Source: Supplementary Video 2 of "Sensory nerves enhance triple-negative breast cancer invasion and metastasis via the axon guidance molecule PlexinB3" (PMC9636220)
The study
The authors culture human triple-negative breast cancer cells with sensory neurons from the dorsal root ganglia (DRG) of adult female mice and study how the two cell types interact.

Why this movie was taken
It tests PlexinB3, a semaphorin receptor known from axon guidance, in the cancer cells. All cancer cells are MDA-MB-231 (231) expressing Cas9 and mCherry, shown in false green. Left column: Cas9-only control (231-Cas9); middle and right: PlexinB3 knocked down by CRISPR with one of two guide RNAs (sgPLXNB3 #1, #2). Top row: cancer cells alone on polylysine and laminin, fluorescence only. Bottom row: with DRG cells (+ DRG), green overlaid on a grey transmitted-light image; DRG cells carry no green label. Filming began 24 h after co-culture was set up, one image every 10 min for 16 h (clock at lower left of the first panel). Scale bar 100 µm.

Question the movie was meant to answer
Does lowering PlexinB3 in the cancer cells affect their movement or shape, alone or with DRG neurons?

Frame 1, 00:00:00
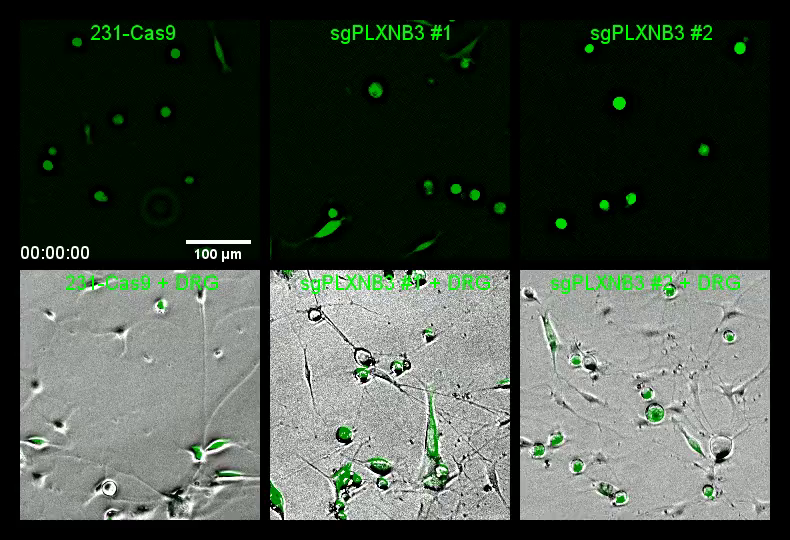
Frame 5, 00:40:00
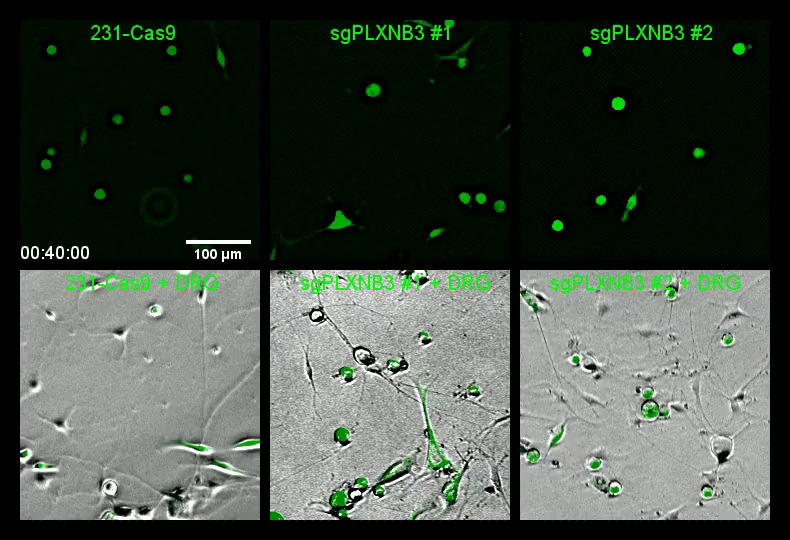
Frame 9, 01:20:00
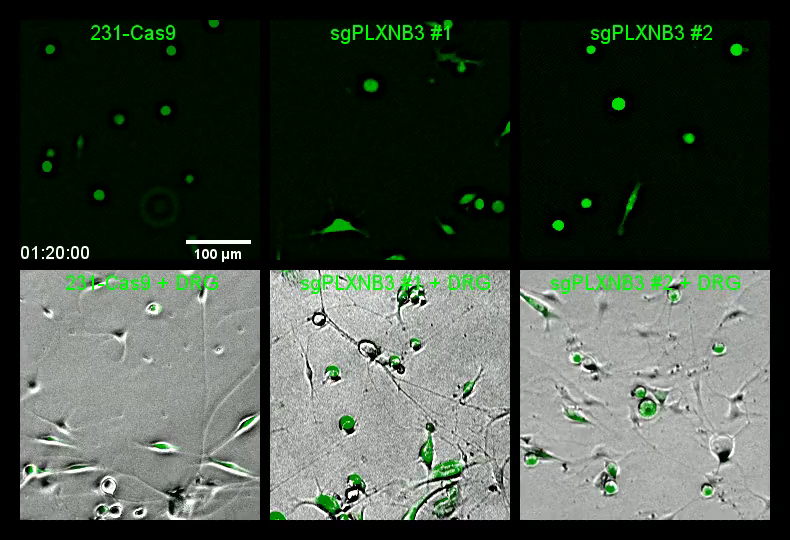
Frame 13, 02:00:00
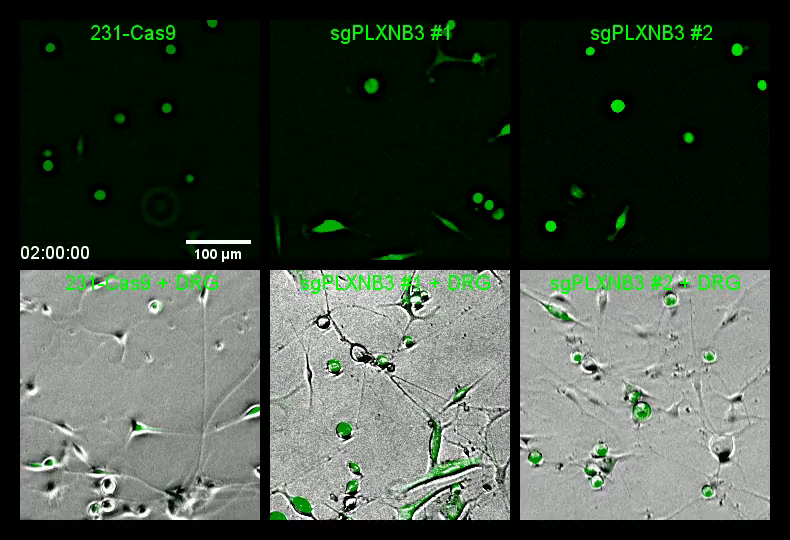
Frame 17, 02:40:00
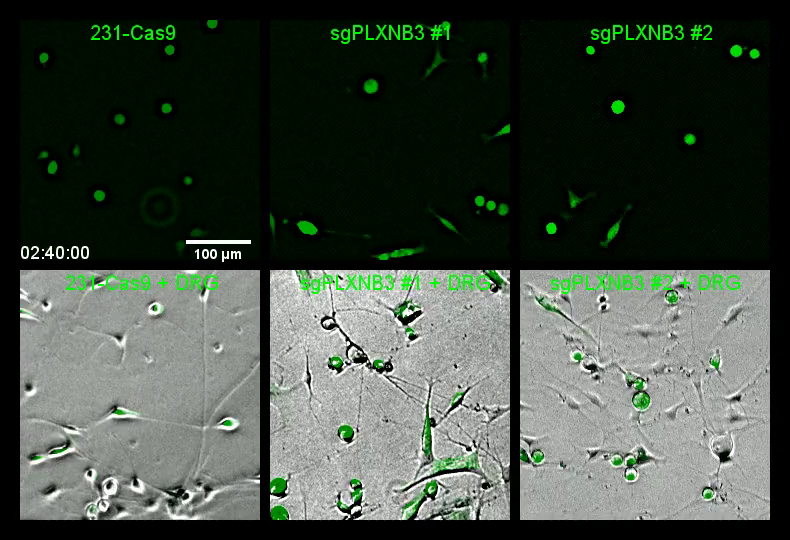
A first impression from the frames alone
One neuronal body appears to be reeled toward another until they touch. Seen: the two bodies start roughly 100 µm apart on a straight cable. The gap narrows to about 60 µm by 03:30 and 35-40 µm by 07:40, and they are in contact by about 09:30. Most of the travel is by the upper body, while the lower one stays almost in place. The notes treat the neurons as a fixed substrate and miss this. Known: cultured sensory neurons can aggregate as tension in neurites and glia draws cell bodies together. Inference: the cable shortens under tension, so the track that cancer cells hold is itself moving and loaded. That could move, stretch or release attached cancer cells whatever their PlexinB3 level.

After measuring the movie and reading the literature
Two nerve cell bodies draw together in culture
In one field, two probably neuronal cell bodies joined by a fibre moved from about 100 to 30 micrometres apart over nine hours and touched, resembling the clustering already known from other cultured neurons.

Cause is untested here: the link was not cut, nothing was inhibited, the bodies are unlabelled and no DRG-only field exists. The count is one approaching pair of two measurable pairs; guide #2's pair separates slightly.

Two round, unlabelled, fibre-bearing bodies in the guide #1 + DRG field do come together. With the movie's scale bar (65 px = 100 µm) their centres are 99 µm apart at the start, 57 µm at 03:30, 39 µm at 07:40 and 30 µm at 09:00, when their outlines touch. Five debris marks in the same panel stay within one pixel, so this is not stage drift. They look like DRG neuron bodies, but nothing stains them.

The picture of one neuron reeled toward a fixed partner needs correction. The upper body travels further (79 µm net by frame 47), but the lower one also moves (26 µm net). It approaches during the fastest closing (frames 7-16), is carried down and right with the upper body in frames 25-40 while the gap stalls, then comes partly back. The link is mostly straight but bends at frames 12-15. Later the fibre can be followed from the lower body past the side of the upper body to the top of the field, and that upper stretch lengthens as the body descends. The body may therefore slide along a continuous fibre as well as, or instead of, being pulled by a shortening one. Two rounded cancer cells join the same clump.

One episode looks like towing: as a cancer cell crawled along the right-hand bundle, the lower body moved about 29 µm that way (frames 30-39), then about 11 µm back after the cell left. But this is one of three visible contacts; in the others the body did not follow, and it also moved 18-19 µm with no cell on the bundle. It pulled the bodies apart, so it cannot explain the approach.

The source paper treats fibres as tracks and measures only cancer cells; the passages, Figs 3 and 5 and Supplementary Figs 2, 3 and 5 examined do not report neuron body movement. The general process is known: neurons joined by taut neurites drag one another into clusters in hippocampal and locust cultures, and a contracting explant rearranges axon networks.

Verdict: a real movement and one new example of a familiar behaviour. Tension is likely but inferred; release of cancer cells was not shown. In this field, the 'track' moved tens of micrometres during a migration assay.

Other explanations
1. Upper body slides or is carried along a continuous fibre bundle (for example by glia or zippering), without shortening of the link: about 27% as the main cause. For: the fibre runs past the body, the upper stretch lengthens, and a side branch at the body disappears at frames 23-26. Against: the lower body also moves toward the upper (10 µm, frames 7-16). This may act together with tension.

2. Cancer cell traction drives the approach: about 8% as the main cause. For: in 1 of 3 visible contacts of a cancer cell with the right-hand bundle (frames 28-35), the lower body moved from -16 to +13 µm along the bundle as the cell advanced, then back to +2 µm by frame 55. Against: that pull was AWAY from the upper body and stalled closing; during the other two contacts (a long cell tip near frames 1-6, a second cell about frames 8-22) the lower body did not move toward the cell and went the other way, 0 to about -14 µm; it also moved 18-19 µm along the same axis in frames 60-70 with no cancer cell on that bundle.

3. Passive drift, stage motion or free rolling: under 3%. Static debris 0-1 px; directed motion over 9 h.

4. The bodies are not neurons (glia or debris): about 10%, an identity caveat that could hold under any of these. No label; they do bear several fibres.

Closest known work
Nearest: PMC3222678 (opened, keyword passages): rat hippocampal neurons. Same: fasciculated straight neurites taken as under tension, the stronger cell drags its neighbour closer, bodies cluster. Differs: hippocampal neurons from embryos on patterned islands, no cancer cells.
PMC3904852 (opened, keyword passages): adult locust ganglion neurons. Same: neurite tension overcomes substrate adhesion, neurons move and merge into clusters. Differs: species, days, no cancer cells.
PMC5478281 (opened, keyword passages): mouse olfactory axon networks. Same: contraction of the explant pulls on and rearranges the axon network, axon zippering. Differs: explant, not single body pairs.
PMC7928449 (opened, keyword passages): dissociated adult mouse DRG neurons. Same: cell source. Differs: synaptic connections; no body movement in the passages read.
PMC6783273 (not opened, abstract only): cortical neuron migration and clustering.
Left as new: one example in an adult mouse DRG and breast cancer co-culture, with a time course. No paper on cancer cells pulling neurites was seen in searches 23 and 37; those were narrow word searches.

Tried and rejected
Whole-panel phase correlation for drift: dominated by moving cells, replaced by static debris marks. Kymograph of the link to see whether markers converge uniformly: too blurred to separate contraction from sliding. Tracking of bodies in other panels as controls: too few and no DRG-only field. 'Lower body is a fixed anchor': rejected. Cancer cell traction as the cause of the approach: rejected as main cause because the one clear episode pulled the wrong way. Cancer cell towing as a repeatable event: contacts counted by eye with the whole track, 1 of 3, so its probability was lowered from 0.25 to 0.15.

